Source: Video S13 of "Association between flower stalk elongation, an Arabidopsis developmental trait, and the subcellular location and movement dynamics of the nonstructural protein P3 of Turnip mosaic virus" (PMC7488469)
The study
The authors compare P3 proteins from two virus strains, UK 1 and JPN 1, which affect Arabidopsis development differently. They express fluorescently tagged P3 in Nicotiana benthamiana leaf cells by agroinfiltration and follow its location and movement by confocal microscopy.

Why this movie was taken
It belongs to the experiments in which P3-GFP (green) was co-expressed with the viral membrane protein 6K2-ChFP (red) of the same strain in leaf epidermal cells, about 1 day after infiltration. Purple/magenta is chlorophyll autofluorescence, marking chloroplasts. File order suggests the UK 1 pair, but the strain is not certain. Left panel: merged fluorescence; right panel: the same field overlaid on a transmitted-light image. 22 frames; the frame interval and total duration are not given. Scale bar 20 µm.

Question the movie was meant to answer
Where are the green, red and purple signals relative to one another, and how does each behave over time?

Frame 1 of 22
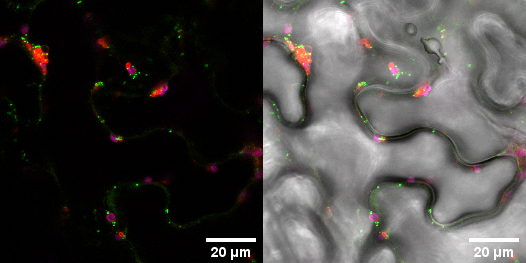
These are leaf epidermal pavement cells, whose interlocking lobes show in transmitted light. A large vacuole presses the cytoplasm into a thin layer under the wall, where myosins normally haul organelles along actin and drive streaming. The cells make two viral proteins without, as far as the background says, the rest of the virus. In potyvirus infections, 6K2 remodels ER membrane into vesicles that carry replication complexes and often dock at chloroplasts; P3 is a membrane protein reported in ER- and Golgi-associated mobile bodies. The movie asks whether P3 joins 6K2 membranes and whether the two travel together.

At this moment they are neighbours more than partners. 6K2-ChFP outlines rings, probably swollen vesicles cut in cross-section, several packed into one large cluster and others pressed against chloroplasts. A chloroplast profile also lies within the cluster's tapering end, so the cluster resembles the mixed assemblies of 6K2, ER, Golgi membrane and chloroplasts reported in TuMV-infected cells (PMC3542527). P3-GFP sits mostly in separate puncta about a micrometre or less across, strung along the cortical cytoplasm and gathered around the 6K2 cluster and chloroplasts. A faint P3 haze along the cell edge could be cortical ER. The signals overlap only at small spots, most on the cluster's rim and some over its body, which could mean contact or simply closeness below the microscope's resolution. One frame cannot show which bodies move or stay attached.

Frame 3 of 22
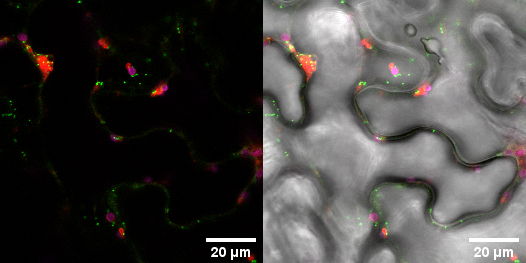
Both proteins are on the move, but not everywhere. The large 6K2 cluster already travels about 3 µm along the cell edge in two frames, keeping its thin-walled vesicle, and the chloroplast behind it covers a similar distance, which suggests streaming or actin-myosin transport of this stretch of cytoplasm. The chloroplast profile within the cluster fades from view, probably by turning or leaving the focal plane. At the chloroplast-6K2 pair inside the upper lobe, by contrast, the 6K2 body stays beside its chloroplast while P3 puncta that had gathered there spread into the nearby cytoplasm. In the cell at the left edge, scattered P3 puncta regroup, several now forming a short row. That would fit myosin-driven transport along an actin strand, but actin is unlabelled and puncta cannot be matched one to one between frames.

Not all P3 is free to travel. The group beside the 6K2 patch at the lobe bend and the puncta wedged against the chloroplast along the wall persist, so some bodies are probably tethered or trapped in crowded cytoplasm. P3 spots still dot the moving cluster, fewer now along its rim, as if sliding across it, though they could lie above or below.

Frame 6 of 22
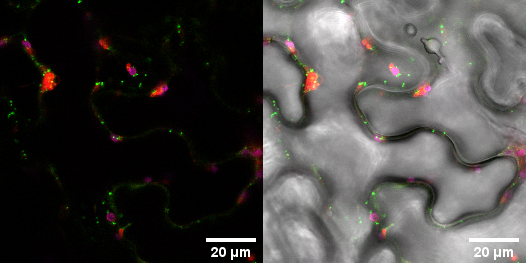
The large 6K2 compartment speeds up: it travels roughly 7-8 µm along the cell edge, with its biggest step last, and changes from a drawn-out triangle into a compact body. Its thin-walled vesicle stays attached, so the main mass holds together. The chloroplast and small 6K2 body behind it shift the same way but lag, the chloroplast covering only about 3 µm, and a gap opens along the strand. A common direction suggests streaming or actin-myosin pulling in shared cytoplasm, though no motor is labelled; the unequal advance shows that the pieces are not locked together. The chloroplast-docked pairs in the upper lobe remain in place.

P3 follows only in part. Fewer bright puncta dot the cluster's body, while others string along the strand stretching out behind it, so P3 is probably carried in the same cytoplasm or loosely tethered, not built into the 6K2 membrane. Elsewhere P3 puncta keep rearranging in the left-hand cell, and the group at the lobe bend holds.

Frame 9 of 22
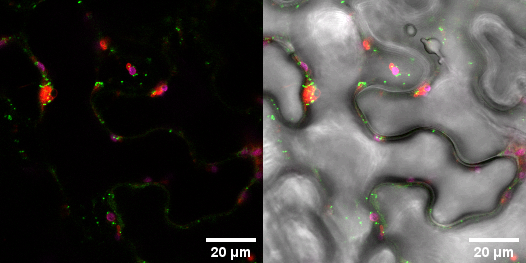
The large 6K2 compartment keeps travelling the same way along the cell edge but is slowing: it covers roughly 5 µm, with its steps shrinking from about 3 to about 1 µm per frame, and its thin-walled vesicle stays attached. The chloroplast behind covers about twice that distance, with its biggest step last, and closes much of the gap. Unequal speeds argue against one rigid unit; more likely, organelles on a shared cytoplasmic strand are pulled separately, or the bulky cluster drags against streaming cytoplasm.

P3 bodies now collect in a band at the cluster's trailing edge, with a few at its leading edge. A queue behind a slow obstacle would produce this, as would P3 binding to 6K2 membrane; the rim location still shows close contact, not merging. P3 thus stays with the cluster more than I suggested before.

The chloroplast-docked 6K2 body in the upper lobe and the P3 group at the lobe bend stay put, so movement remains local within the cytoplasm.

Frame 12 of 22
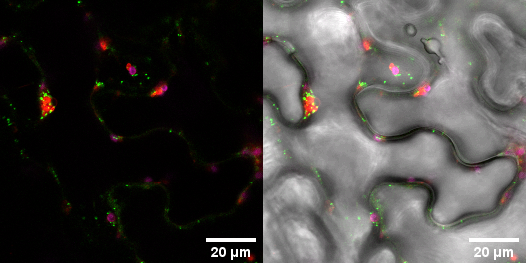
The 6K2 compartment is slowest at the start of this stretch, about 0.9 µm in one frame, then moves on at about 1.7 µm per frame, roughly 4 µm in all, while the organelles behind it keep arriving. The trailing chloroplast travels steadily at almost 3 µm per frame, about twice as far overall, and now reaches the cluster's rear. It dims on the way, probably as it slips out of the focal plane.

The trailing band of P3 bodies persists at first and then loosens: discrete puncta dot the 6K2 body, line its side and increasingly mark its leading tip. That weakens my idea of a simple queue, because P3 bodies apparently pass over or around the cluster, or are held at its surface. Where spots overlap 6K2 they remain separate puncta, which fits close association better than the two proteins blending into one membrane. Without depth information, bodies lying above or below could look the same.

The thin-walled vesicle stays attached. The chloroplast-docked 6K2 body in the upper lobe and the P3 group at the lobe bend hold their positions, so local anchoring persists.

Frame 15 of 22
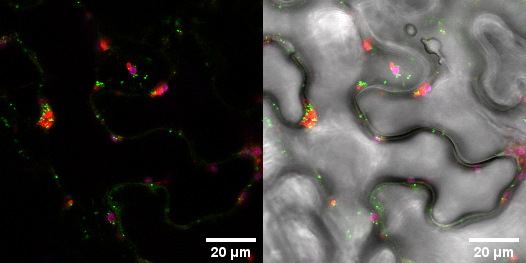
The large 6K2 compartment keeps moving and picks up speed: after a brief dip its steps grow from about 1.3 to 2.4 µm per frame, between 5 and 6 µm in all. The trailing chloroplast keeps pace and stays just behind, which fits a shared pull from streaming or actin-myosin. As the compartment reaches the bend of the wall, its narrow leading tip widens into a broad front, so it behaves as a deformable aggregate of membranes. The thin-walled vesicle fades from view; it may have left the focal plane, collapsed or been drawn in.

P3 puncta still dot the 6K2 body, but they thin out at its front and concentrate on the rear and one flank. The bodies thus travel with 6K2 while rearranging on or around it, probably through loose contact, though the compartment turning could look similar.

The chloroplast-docked 6K2 bodies and the P3 group at the lobe bend hold. A smaller 6K2 body in the lower-left cytoplasm, faint until now, brightens sharply with P3 at its rim, probably coming into focus.

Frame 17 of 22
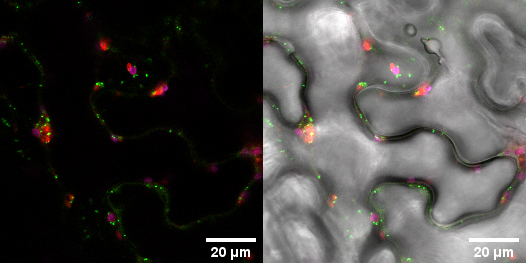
The 6K2 compartment keeps accelerating and rounds the tip of the neighbouring wall lobe, covering about 6 µm with the second step larger than the first. A faint P3-lined thread runs ahead of it toward the small 6K2 body in the lower cytoplasm, probably the cytoplasmic strand it is following.

As it passes, the compartment loosens: the compact 6K2 mass becomes dimmer and lumpier, its rear resolves into thin-walled outlines, and a chloroplast emerges on its flank while the faint trailing one lags. The fixed 6K2 bodies keep their brightness, so the change belongs to the cluster and not to the focus of the whole field. Because a chloroplast profile already lay within the cluster at frame 1, rolling or spreading through the focal plane explains the flank chloroplast better than new attachment, though it may not be the same one. P3 puncta reshuffle with it, first crowding one flank, then spreading from the rear to the leading tip. They remain discrete, which again favours co-transport in shared cytoplasm with contact over merging.

The small 6K2 body opens into a curved, ring-like profile with P3 on its rim. P3 puncta also rearrange along the lower lobe, while the chloroplast-docked 6K2 bodies in the upper lobe stay anchored.

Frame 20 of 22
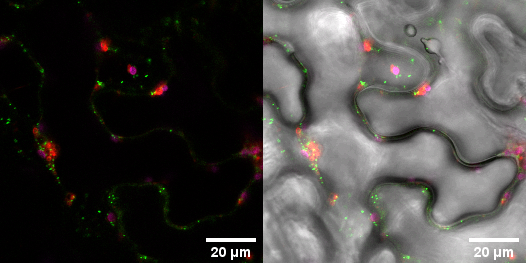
The travelling 6K2 compartment stretches out as it passes the tip of the wall lobe. A ring-shaped 6K2 body becomes distinct at its rear, moves about 2 µm and then almost stops, while the main mass moves on roughly 7 µm, slowing from about 3.4 to 1.5 µm per frame. The cluster is thus a loose assembly whose vesicles can lag, probably where one snags in the thin cytoplasm at the lobe. Thin-walled 6K2 outlines and P3 puncta still bridge the gap, so complete separation is not shown. The flank chloroplast keeps pace with the main mass, and the faint trailing one advances about 7 µm to lie beside the ring, so they share transport, though not necessarily a direct attachment.

Only P3 haze and a foremost punctum mark most of the narrow strand ahead until the last frame, when a tapering file of puncta leads the 6K2 mass. P3 bodies may have moved forward, but the focal plane also begins to shift in that frame, dimming the stationary upper-lobe 6K2 body, so some may simply have come into view. The foremost punctum barely moves through most of the approach. P3 can therefore wait in 6K2's path and perhaps advance ahead of it, which again favours separate bodies on a common route.

The small 6K2 ring farther along that route keeps P3 at its rim, and the chloroplast-docked bodies in the upper lobe remain anchored.

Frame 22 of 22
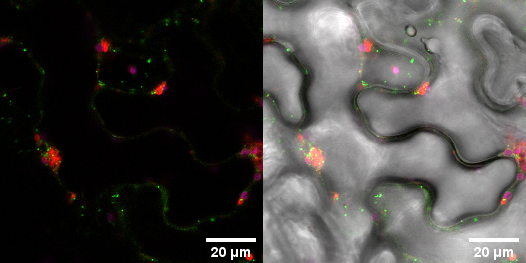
The lagging 6K2 ring starts moving again and follows the main mass, each advancing about 3 µm; the ring keeps about 1.3 µm per frame while the main mass slows from roughly 2 to 1 µm. The two are therefore probably still linked through membrane or a shared strand, so the near-stop I described was a temporary snag and not the start of a split. Faint thin-walled 6K2 outlines lie between them and on the main mass's flank, which fits a loose vesicle assembly.

P3's leading file bunches at the tip and then thins, while puncta persist over the 6K2 body and in the gap behind it. The advancing cluster has probably caught up with some; others may have left focus. The small 6K2 ring ahead barely moves.

In the upper lobe, one 6K2 body nearly vanishes beside its stationary chloroplast. That chloroplast and another along the wall dim too, while a neighbouring 6K2-chloroplast pair brightens, so the focal plane has shifted and undocking is not shown. The lobe-bend P3 group holds its place, though dimmer. Overall, the movie shows P3 as discrete bodies travelling with or gathering around 6K2 membranes, with contact likely but fusion unproven, and chloroplasts either anchoring 6K2 or moving alongside it.

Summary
In these epidermal cells, a thin cytoplasmic layer between wall and vacuole carries organelles, probably by actin-myosin transport and streaming, though neither is labelled. 6K2-ChFP marks clustered, partly ring-shaped membrane bodies, some beside chloroplasts; P3-GFP marks smaller, discrete bodies. The frame interval is unknown, so times are frame numbers.

The largest 6K2 cluster moves from the start and travels roughly 40 µm along one cell edge. It compacts by frame 6, is slowest around frames 9-10 (about 1 µm per frame), speeds up to over 3 µm per frame by frames 17-18 as it rounds a wall lobe, then slows again to about 1 µm. A ring-shaped 6K2 body lags by frame 20 but follows again by frame 22, so the cluster is probably a loose, linked assembly. P3 bodies dot it throughout, collect at its rear (frame 9), mark its side and tip (frame 12), and appear in a file ahead of it (frame 20), then thin out.

Meanwhile, 6K2 bodies beside upper-lobe chloroplasts barely move. One nearly disappears by frame 22 beside its dimming chloroplast; other fixed structures dim or brighten together from frame 20, so a focus shift explains it better than undocking.

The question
The movie answers partly. P3 lies mainly in discrete puncta beside, around or apparently over 6K2 bodies, with limited overlap (frames 1, 12, 17). Some P3 moves with the large 6K2 cluster while changing position around it (frames 1-22); other puncta move independently or hold, as at the lobe bend. 6K2 bodies either travel or stay beside chloroplasts. Chloroplasts likewise stay put (upper lobe) or move with the cluster: one trails it throughout, and another shows within it at frames 1-2 and on its flank from frame 16, perhaps the same one. Relative position and behaviour are therefore fairly clear. Single optical sections cannot establish binding, membrane fusion or true colocalisation, and speeds need the frame interval.

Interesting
1. The 6K2 cluster deforms, and one ring lags then follows (frames 17-22), with thin-walled 6K2 outlines in the gap. Vesicles may be joined by flexible membrane or share a strand. I am confident of the lag, unsure of the link. Fast 3D imaging with an ER marker, or laser cutting of the gap, could test it.

2. Some 6K2-chloroplast pairs stay anchored while other chloroplasts travel with 6K2. Docking may immobilise certain bodies, or local cytoplasm may simply be still. 6K2 expressed alone can gather chloroplasts, and in infected cells this needs actin and myosin (PMC3656112), so moving mixed clusters could be an early step. The contrast is clear, its cause uncertain. Labelling actin, applying latrunculin B and comparing chloroplasts with and without 6K2 would help.

3. P3 bodies redistribute around the cluster, most noticeably from its rear (frame 9) toward its tip (frame 12), back toward its rear (frame 15) and into a file ahead (frame 20). They may be Golgi or ER-exit-site bodies making transient contacts, or independent traffic on the same route. Redistribution is moderately certain up to frame 15; the file ahead coincides with the focus shift, and contact is much less certain. Golgi and ER-exit-site markers, 3D tracking, FRET-FLIM and a P3-free Golgi control could separate these.

